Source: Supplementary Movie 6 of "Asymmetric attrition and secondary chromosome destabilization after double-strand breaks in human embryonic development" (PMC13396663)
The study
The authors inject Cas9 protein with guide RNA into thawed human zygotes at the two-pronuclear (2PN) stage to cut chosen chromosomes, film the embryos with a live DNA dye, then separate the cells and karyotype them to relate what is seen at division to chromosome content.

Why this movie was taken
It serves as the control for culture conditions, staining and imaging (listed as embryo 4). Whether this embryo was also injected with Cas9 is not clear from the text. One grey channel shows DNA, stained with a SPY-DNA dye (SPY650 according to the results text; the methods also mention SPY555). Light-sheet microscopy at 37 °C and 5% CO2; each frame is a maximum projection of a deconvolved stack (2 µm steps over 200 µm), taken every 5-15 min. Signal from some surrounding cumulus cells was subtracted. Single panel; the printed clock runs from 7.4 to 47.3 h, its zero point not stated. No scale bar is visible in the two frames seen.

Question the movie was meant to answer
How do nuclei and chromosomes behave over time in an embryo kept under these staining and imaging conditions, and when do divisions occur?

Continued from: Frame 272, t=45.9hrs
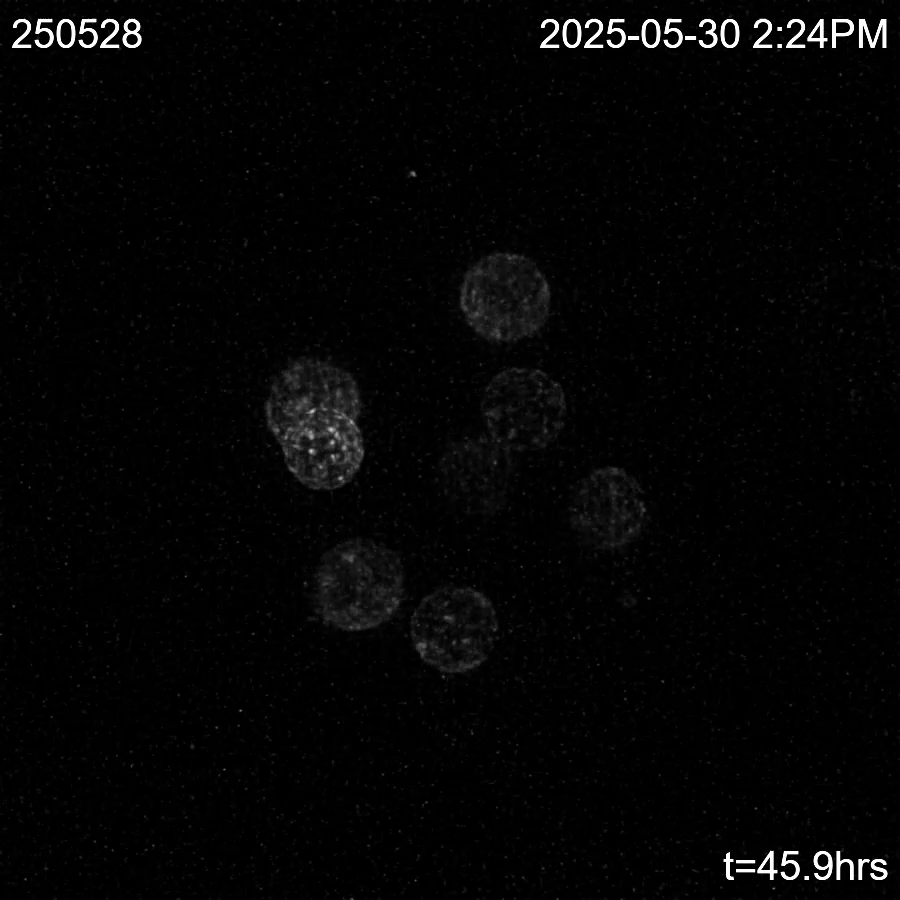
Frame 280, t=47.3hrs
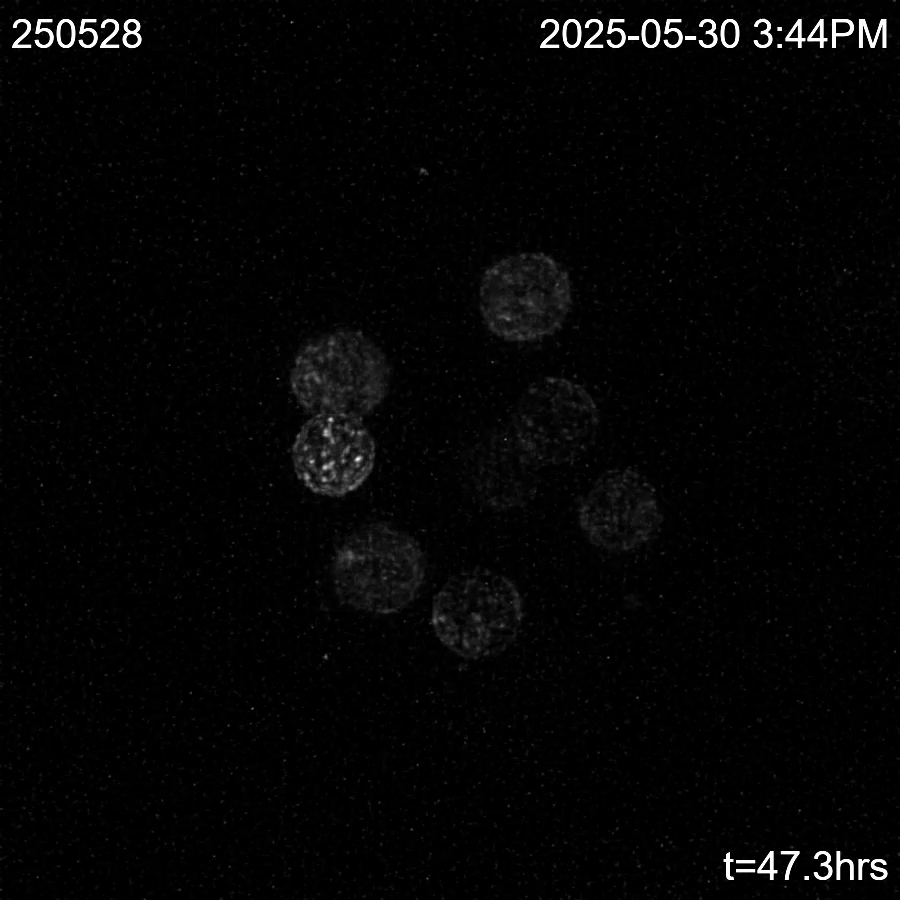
The embryo ends the movie with eight nuclei still in interphase, and no cell visibly enters a fourth mitosis. The oldest daughters are about 12 hours past anaphase. The leading lineage's previous interphase lasted roughly 13 hours or more, so this is not yet evidence of arrest. Human embryos generally strengthen their own transcription around the eight-cell stage, but a DNA dye cannot show that here.

The nuclei stay round, without consistent swelling or condensation. The spotted nucleus, a daughter of the second cell to divide, slides clear of its larger neighbour by about 46.8 h, confirming two separate nuclei that had overlapped in projection. Its compact chromatin points shift and vary but persist to 47.3 h, so they are a lasting feature of this nucleus rather than a passing one.

The faint extra DNA spot neither grows nor condenses, leaving its identity open. This embryo has completed three rounds of nuclear division under these conditions, with segregation spread over about six hours in the third.

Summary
The embryo divides without growing, copying its DNA in interphase and sharing it between smaller cells by mitosis. The zygote's two chromosome clusters, probably the parental genomes, came together after pronuclear breakdown at about 5.0 h. They held as one plate until 6.9 h and were parting by 7.0-7.2 h. The two daughter nuclei had reassembled by about 8 h, and one daughter cell was multinucleated. The two cells entered a second mitosis at 18.0-18.2 and 18.9-19.0 h, and four main nuclei had formed by 20.8 h. These decondensed and swelled through a long interphase.

The third mitosis came one cell at a time. Chromosomes condensed, lost their rounded nuclear outline as the envelope broke down, gathered (presumably on spindle microtubules) and separated. Anaphase began at about 35.2, 37.3-37.4, 39.8-39.9 and 41.0 h, roughly 1¼ to 2½ hours after each breakdown. Each separated set rebuilt a nucleus that swelled and dimmed. Eight round interphase nuclei, presumably one per cell, remained until 47.3 h. Nuclear import, spindles and cytokinesis are inferred, because only DNA was labelled.

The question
Largely answered for this embryo. Under these conditions it completed three rounds of nuclear division: anaphase at about 7.0 h, between 19.0 and 20.8 h (a gap in the recording), and from 35.2 to 41.0 h. The first mitosis, about two hours from breakdown to anaphase, matches published human zygotes [PMC11199590]. The authors list this embryo as normal, without aneuploidies and with normal timing. The DNA signal is broadly compatible with that: no bridge or lagging chromosome was evident at first or third anaphase, though projection and overlap could hide one, especially in the third cell. One bent DNA strand near the third and fourth cells stayed unidentified, as did a few faint patches, one of them probably polar-body DNA. One embryo, with uncertain injection status and no undyed, unilluminated comparison, cannot show that dye or light is harmless, nor can this signal establish chromosome content.

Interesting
First, the multinucleated two-cell sister split its DNA into compartments during nuclear reassembly (7.7-8.4 h). It condensed all three together at 18.0 h, broke them into three clusters at 18.2 h and gathered these into one rosette by 18.5 h. Mitosis thus reunited separately packaged chromosomes, as reported for many multinucleated human two-cell blastomeres [PMC11199590]. I am confident of the gathering, less so of complete recovery. Envelope and kinetochore labels, faster three-dimensional imaging and single-cell karyotyping would test it.

Second, asynchrony grew from 40-60 minutes at second breakdown to about six hours across third anaphases. Probable sisters divided roughly 3½ to 4½ hours apart, and cells of the two lineages alternated. Unequal cytoplasm, incomplete replication or checkpoint delay could explain this. The spread is clear, the lineage less certain. Membrane-labelled lineage tracing with replication and damage reporters would help.

Third, a DNA strand appeared at 39.1 h, shortened to a chromosome-like rod, and faded at 40.6 h as the third cell's sets decondensed. It could be a stray chromosome or debris. I have low confidence either way, because the third cell's signal dropped out at 39.1-39.3 h; centromere labelling and unprojected stacks would decide.

